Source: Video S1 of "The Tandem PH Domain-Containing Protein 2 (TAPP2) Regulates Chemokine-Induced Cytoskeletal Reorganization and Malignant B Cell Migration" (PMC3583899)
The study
The authors use human leukemia and lymphoma B cell lines to ask whether TAPP2, an adaptor protein that binds the PI3K product PI(3,4)P2, has a part in how these cells move in response to the chemokine SDF-1 (CXCL12). They compare control cells with cells in which TAPP2 is knocked down by lentiviral shRNA.

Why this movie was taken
It is the control for a cell-tracking test in a microfluidic channel. NALM-6 cells (human leukemia B cell line) carrying the control lentivirus sit on a fibronectin-coated, BSA-blocked channel at 37°C, in a 100 nM SDF-1 gradient, higher at the bottom of the picture. Single greyscale panel, no fluorescent marker shown. Manual tracks are drawn over selected cells: blue for cells classed as moving toward higher SDF-1, red for cells classed as moving away. Printed clock 0 to 240 min; 121 frames suggest about 2 min per frame, although the caption says images were taken every 1 min. Scale bar 100 µm.

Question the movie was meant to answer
How do control cells behave in a stable SDF-1 gradient: how many move, how far, and in which direction?

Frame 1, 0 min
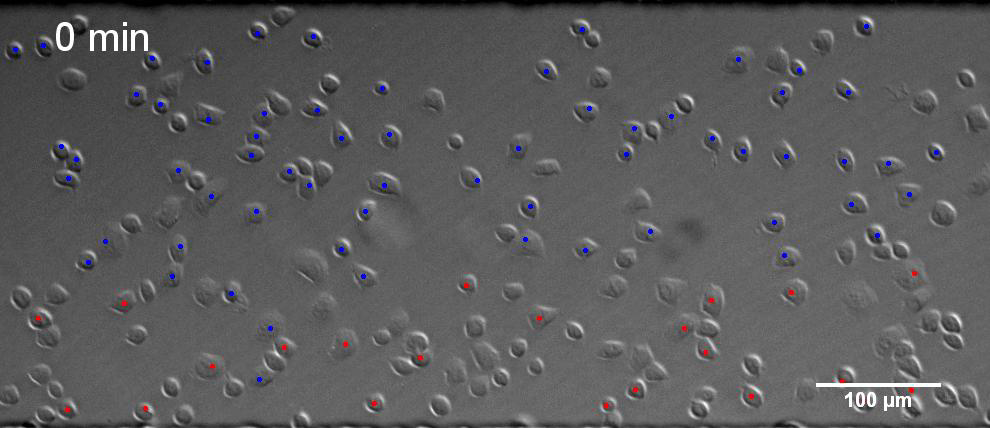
NALM-6 cells, a human B-precursor leukemia line, rest on fibronectin in a channel roughly 350 µm wide, where SDF-1 rises from one side wall to the other. From other work, SDF-1 binds CXCR4, whose Gi signalling activates PI3K and Rac; actin then pushes out a leading edge, integrins such as VLA-4 grip the fibronectin, and myosin II retracts the rear. PI3K makes PIP3, which phosphatases convert to PI(3,4)P2, the lipid TAPP2 binds. These control-shRNA cells should retain TAPP2, so they set the baseline for how many cells move, how far and in which direction.

At the start the cells are attached but not uniform. Many are compact with steep, high-contrast edges, some are drawn out or angular, which suggests polarity, and others are so thinly spread that they barely stand out. Several of the flattest lie in the high-SDF-1 half, perhaps because chemokine strengthens adhesion there, though one frame cannot show this.

Cells later classed as up-gradient movers start mostly in the low and middle SDF-1 zones, while those classed as moving away start near the source. Receptor saturation or desensitisation could explain that split, but so could the nearby wall, which leaves little room to advance. No movement is visible yet.

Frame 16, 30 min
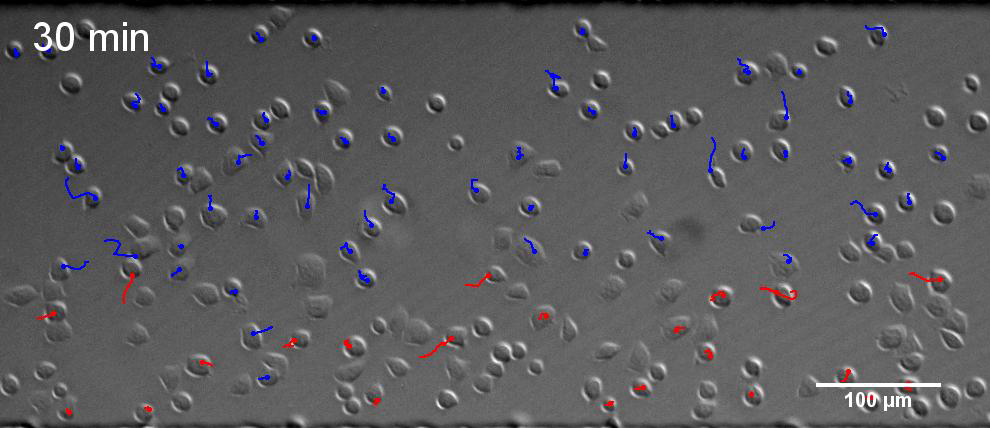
The NALM-6 cells have begun to crawl, but as individuals and in bursts. Most tracked cells shift by less than about one cell diameter, while a few travel 25-30 µm. The cells in the low and middle SDF-1 zones mostly edge up-gradient, often with sideways turns: one leaves its small cluster, heads toward the source for about 20 min, then turns sideways. The channel walls stay in place, which excludes stage drift, and neighbours move differently, so flow is not simply carrying them, although tracked cells on average also edge slightly along the channel.

The cells classed as moving away gain almost nothing toward SDF-1. One backs off about 20 µm between 12 and 28 min, another retreats diagonally by about 14 µm, one wanders and doubles back, one near the middle moves mainly sideways, and most barely move. The classes probably reflect net displacement, not steady behaviour.

Several spread, angular cells in the low-SDF-1 half have become compact, and one flattened again afterwards. Actomyosin contraction and renewed protrusion, driven by CXCR4 signalling, probably underlie these cycles, although slight focus change can exaggerate the edges. Strong fibronectin adhesion or weak polarity could explain why so many stay put.

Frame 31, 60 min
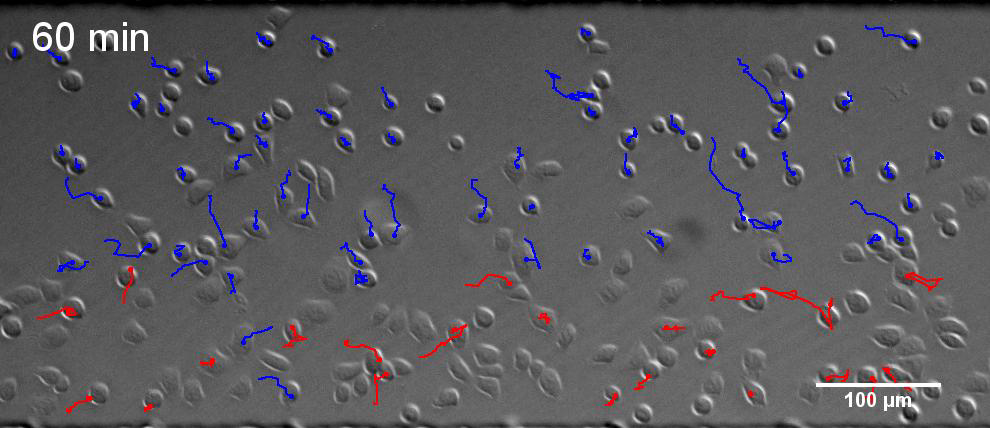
The NALM-6 cells now split more clearly into a motile minority and a large group that barely leaves its place. A cell in the low-SDF-1 half runs about 40 µm up-gradient in 20 min, near 2 µm/min, then stalls beside a wandering neighbour. Another halts on joining a small cluster. Contact may interrupt polarity, but local SDF-1 or spontaneous pausing could also stop them.

Near the source, direction is less stable. One cell classed as moving away first advances toward SDF-1 until about 50 min, then backs up roughly 20 µm within minutes. Another retraces its sideways path and flattens on reaching other cells. A third leaves the source-side wall and meets a cell coming the opposite way. CXCR4 desensitisation or a shallow receptor-occupancy difference could let Rac-driven protrusions form on the wrong side, though random turning would look similar.

Several compact cells there have spread, which fits stronger integrin adhesion at high SDF-1 but does not prove it.

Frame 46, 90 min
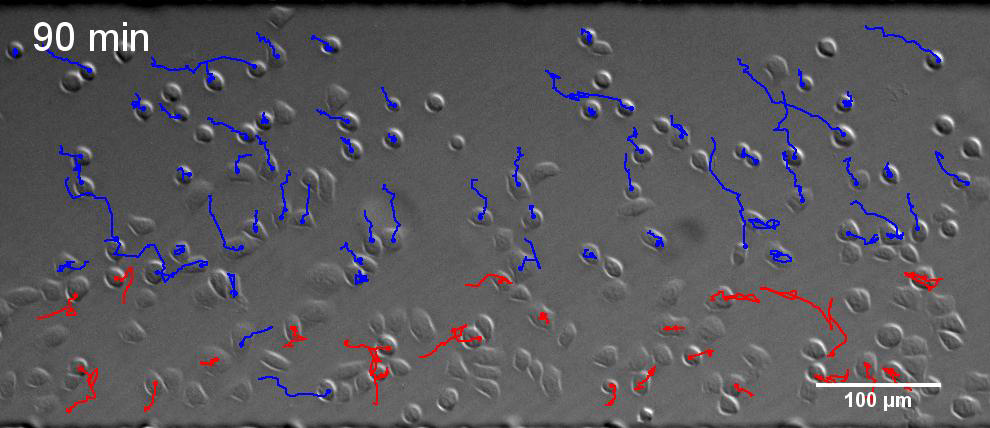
The NALM-6 cells are bringing new individuals into the motile group, again in bursts. Near the middle of the channel, a cell that had drifted sideways turns up-gradient, covers about 30 µm by 80 min (roughly 2 µm/min), then stalls. A new CXCR4-PI3K-Rac front probably formed on its source-facing side, though a chance turn could do the same. The runner that stalled earlier creeps another 20 µm toward the source, and a low-zone cell covers about 55 µm, diagonally up-gradient.

Contact does not always stop them: in the low-SDF-1 zone one cell reaches a neighbour, works past it, then runs about 30 µm sideways in 6 min, ending roughly 65 µm along the channel with no gain toward SDF-1. Such speed across the gradient suggests that SDF-1 does not tightly control direction here.

Near the source, two cells retreat roughly 20 µm from the wall and another glides along it, while one classed as moving away still advances about 40 µm toward SDF-1. So retreat is not universal there, and desensitisation, crowding or confinement by the wall all remain possible. Many cells still barely move.

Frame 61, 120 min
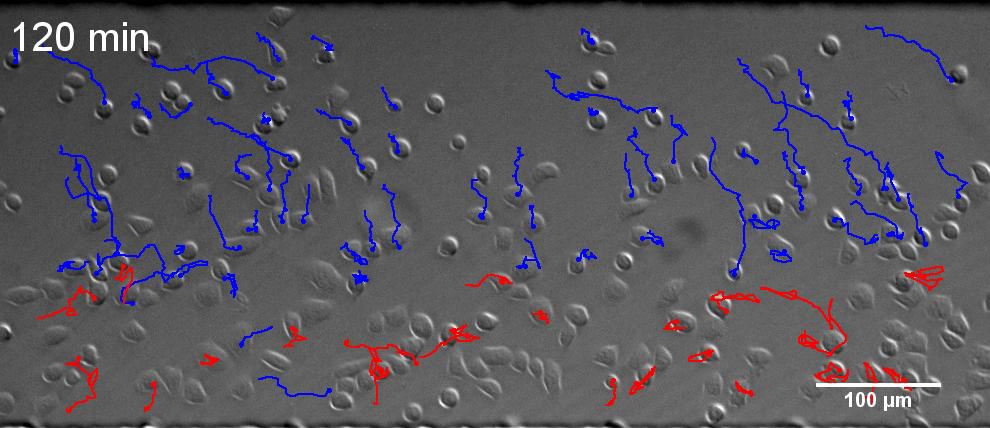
The NALM-6 cells now produce some of their clearest up-gradient runs, still as bursts with pauses. One runner in the low-SDF-1 half adds about 55 µm, diagonally toward the source, and the long mid-channel track gains about 20 µm within 6 min before stopping near the high-SDF-1 region. Two neighbours advance 30-40 µm, elongating and flattening as they go, as expected if CXCR4-PI3K-Rac protrusion is coupled to integrin grip. Another lingers beside a neighbour until about 110 min, then breaks away at roughly 4 µm/min.

Nearer the source, cells classed as moving away often loop or retrace their paths with little net gain, which favours unstable polarity over sustained repulsion.

The cells are also cycling. In the low-SDF-1 zone a round cell splits into two equal daughters at about 94 min, and near the source a rounded cell probably divides at 112-120 min, one product flattening while the other stays small and round.

A different, spread cell contracts and blebs around 116 min. Several round, untracked cells appear abruptly at 120 min, along with an unusually large change in the whole scene, so they were probably carried in during a pause or disturbance, not by crawling.

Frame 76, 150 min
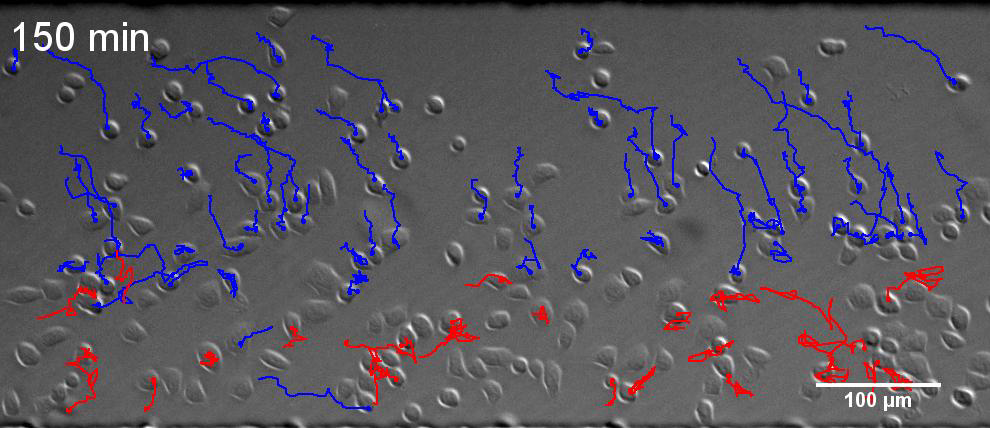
The NALM-6 cells keep recruiting new runners late in the test, so starting is asynchronous even though every cell has had hours in the gradient. In the low-SDF-1 zone, one that had moved little for over two hours travels about 65 µm, diagonally up-gradient, mostly in a burst between 130 and 140 min, then ends beside another tracked cell. A second, almost still until 120 min, advances nearly 60 µm toward the source; its first leap coincides with the disturbance at 120 min, so its speed is uncertain. A third turns from sideways to straight up-gradient for about 40 µm, and a fourth runs a similar distance and stalls in a cluster. Such delays fit a threshold for building a stable PI3K-Rac front, or slow loosening of adhesion.

Near the source, one cell classed as moving away crawls sideways and slightly toward SDF-1; others shuttle, again arguing against steady repulsion.

A mid-channel cell becomes lobed from about 130 min, then smooth and compact by about 146 min, and the cell that blebbed near 116 min also has a nearly smooth body again, so both probably show reversible cortical blebbing. A round cell in the low-SDF-1 zone takes a waisted shape by 150 min, but no separation is visible.

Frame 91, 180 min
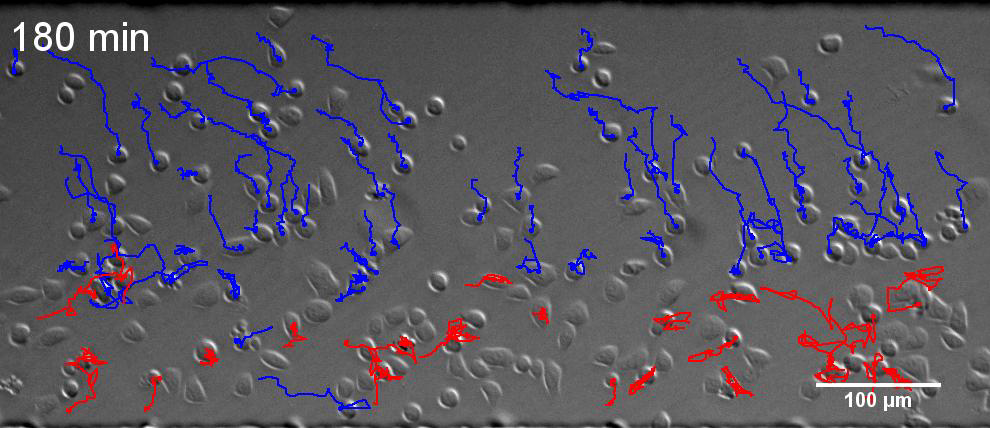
The NALM-6 cells still advance in the low-SDF-1 half, but in shorter steps, and several earlier runners now hold their place near mid-channel. Two low-zone neighbours each gain roughly 20 µm up-gradient. Another, after a long pause, turns straight toward the source, mostly late in the interval. The long mid-channel runner barely moves. Saturating CXCR4 occupancy may leave too small a front-to-back difference to hold a PI3K-Rac front there, although adhesion, desensitisation or neighbours could also stop cells.

In a mid-channel group, one cell advances about 20 µm while its neighbour moves sideways, so contact still permits independent polarity. Near the source, a cell classed as moving up-gradient doubles back along the wall, one classed as moving away dips toward SDF-1 before turning sideways, and another of that class withdraws about 25 µm, so unstable direction is not confined to one class.

Three source-side cells become lobed, at about 160, 170 and 178 min. Strong cortical blebbing could mark contraction off the fibronectin or early apoptosis, and lobing alone does not decide between them. The waisted low-zone cell is a single rounded cell again by about 166 min, so it did not complete division.

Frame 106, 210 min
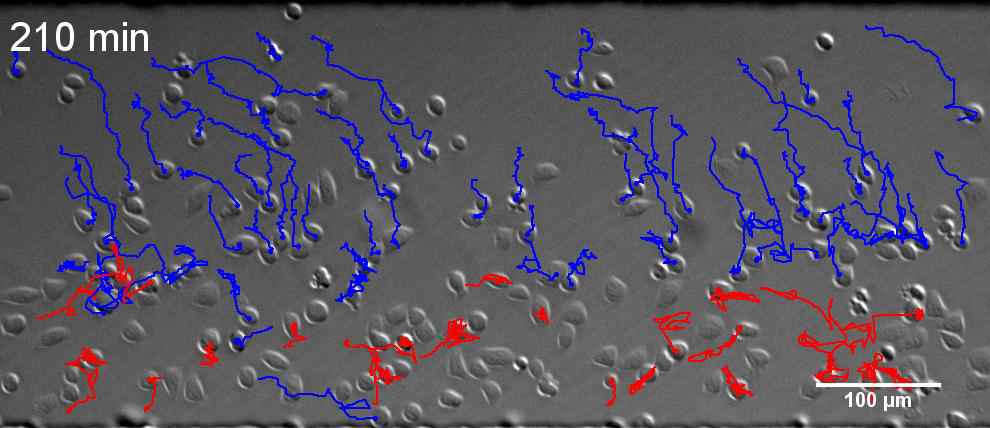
The NALM-6 cells still generate new runs, but near the source these now go mostly across or away from the gradient. One cell classed as moving away travels about 65 µm in 20 min, backing off roughly 30 µm before leaving the field sideways: the most sustained retreat so far. A neighbour runs some 40 µm sideways by 190 min, then stalls against spread cells. Desensitised CXCR4 could explain this, but another cell of that class moves about 25 µm toward SDF-1, which still favours unstable polarity over repulsion.

In the low-SDF-1 half, a cell nearly still for three hours goes about 50 µm diagonally up-gradient, and others gain 20-45 µm, so responsiveness persists.

Strong blebbing continues but is often reversible. The three source-side cells that were lobed become smooth: one flattens again by about 186 min, and the other two are compact by about 202 min. A low-zone round cell likewise turns lobed by 190 min and is nearly smooth at 210 min. Two neighbouring spread cells near the source now contract within about 4 min, from 200 min, and are still lobed at 210 min. Rapid retraction by cortical actomyosin fits this better than death, although no marker tests it.

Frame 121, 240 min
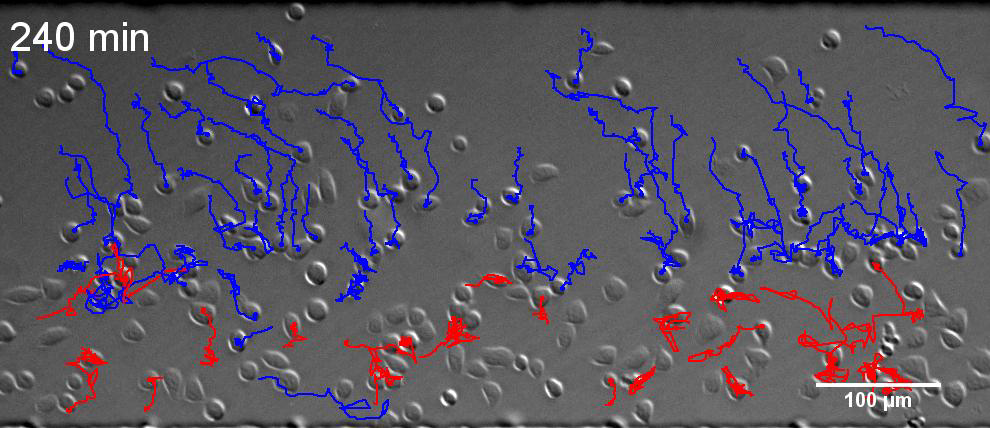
The NALM-6 cells end the test still responsive in the low-SDF-1 half: one gains about 40 µm up-gradient by about 234 min, near 2 µm/min, then stalls, and others add 20-25 µm. One mid-channel cell first creeps up-gradient, then turns sideways, so CXCR4-PI3K-Rac polarity remains changeable.

Nearer the source, retreat is now more common: about six cells classed as moving away withdraw more than 10 µm, and none gains that much toward SDF-1. One pauses, then after about 224 min backs off diagonally roughly 50 µm, and another withdraws about 30 µm. Desensitised CXCR4 or crowding could drive this late shift, though separate random turns remain possible.

The two source-side cells that contracted into lobes are smooth and rounded by about 226 min, which again points to reversible cortical blebbing. A spread neighbour then contracts into lobes from about 230 min and is still lobed at the end, so its fate is unknown.

Overall, these controls move intermittently, biased toward SDF-1 mainly below the high-SDF-1 region, while many untracked cells barely move. Only the knockdown comparison can show TAPP2's role.

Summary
NALM-6 cells sit on fibronectin and sense SDF-1, by other work through CXCR4, with Gi, PI3K and Rac driving actin protrusion, integrins gripping and myosin II retracting the rear. None of these molecules is visible here. Attached but still at 0 min, the cells crawl by 30 min as individuals, in short bursts of about 2-4 µm/min separated by long pauses. By 60 min a motile minority stands out, and by 120 min several cells from the low-SDF-1 half have made long diagonal runs toward the source. New runners keep starting until after 200 min, while several earlier ones stall in the middle of the channel. Nearer the source, cells mostly loop, shuttle or move sideways with little net gain; retreats of about 20 µm occur from the first 30 min, and some of 30-50 µm after 180 min. Untracked cells barely move, and cells near the source are often flat. Two cells appear to divide (94 and 112-120 min). Many cells that bleb into lobes later turn smooth, and some flatten again, so lobing alone does not show death. New cells appear abruptly at 120 min, probably during a pause or disturbance.

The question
The control cells move intermittently with a net bias up the gradient. 63 tracked cells end nearer the source and are classed as moving up-gradient; 21 are classed as moving away. Across all 84, the mean net shift is about 29 µm toward SDF-1 and 20 µm along the channel. The up-gradient class gains a median of about 34 µm toward the source, and the longest net displacements are roughly 100-160 µm, not all of it up-gradient. Starting position largely separates the classes: nearly all of the second group start in the source-side third. The movie answers direction and distance for these chosen cells, best at 120, 180 and 240 min. It does not give a reliable moving fraction, because about half the cells are untracked, they move much less, and selection rules are not shown. Without a no-SDF-1 control or a view of the gradient, bias cannot be attributed firmly to SDF-1. In the companion knockdown movie, 46 tracked cells shift only about 5 µm toward SDF-1, but about 18 µm along the channel. That fits a need for TAPP2 in up-gradient movement, though it compares one hand-selected field with another.

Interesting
1. Up-gradient tracks often end in a mid-channel band, about 150-200 µm into the roughly 340 µm channel (180, 240 min). Tracked cells drift up-gradient below it, slow within it, and drift slightly back beyond about 230 µm. Cells may stop where SDF-1 nears receptor saturation: Jurkat T cells in a 0-100 nM gradient lost direction in the half averaging 75 nM (PMC7231302). Crowding and adhesion could also hold them. The band is fairly clear, its cause uncertain, and class selection sharpens it. Shifting the SDF-1 range at equal cell density should move the band if concentration sets it.

2. Many tracks also veer the same way along the channel, by a similar amount in control and knockdown cells, while the walls stay still. If fluid flows that way, shear could push moving cells or bias their polarity independently of TAPP2. I am fairly sure of the trend, but flow is a guess. Reversing flow, or running it without SDF-1, would test this.

3. Starts are spread over hours: up-gradient cells first get more than 20 µm from their origin anywhere from about 20 to 210 min, half of them after about 80 min. They may need to cross a polarity threshold, or loosen adhesion first. Late starts are clear, the mechanism is not. PI(3,4)P2 and Rac reporters, plus partial VLA-4 blockade, could separate these.

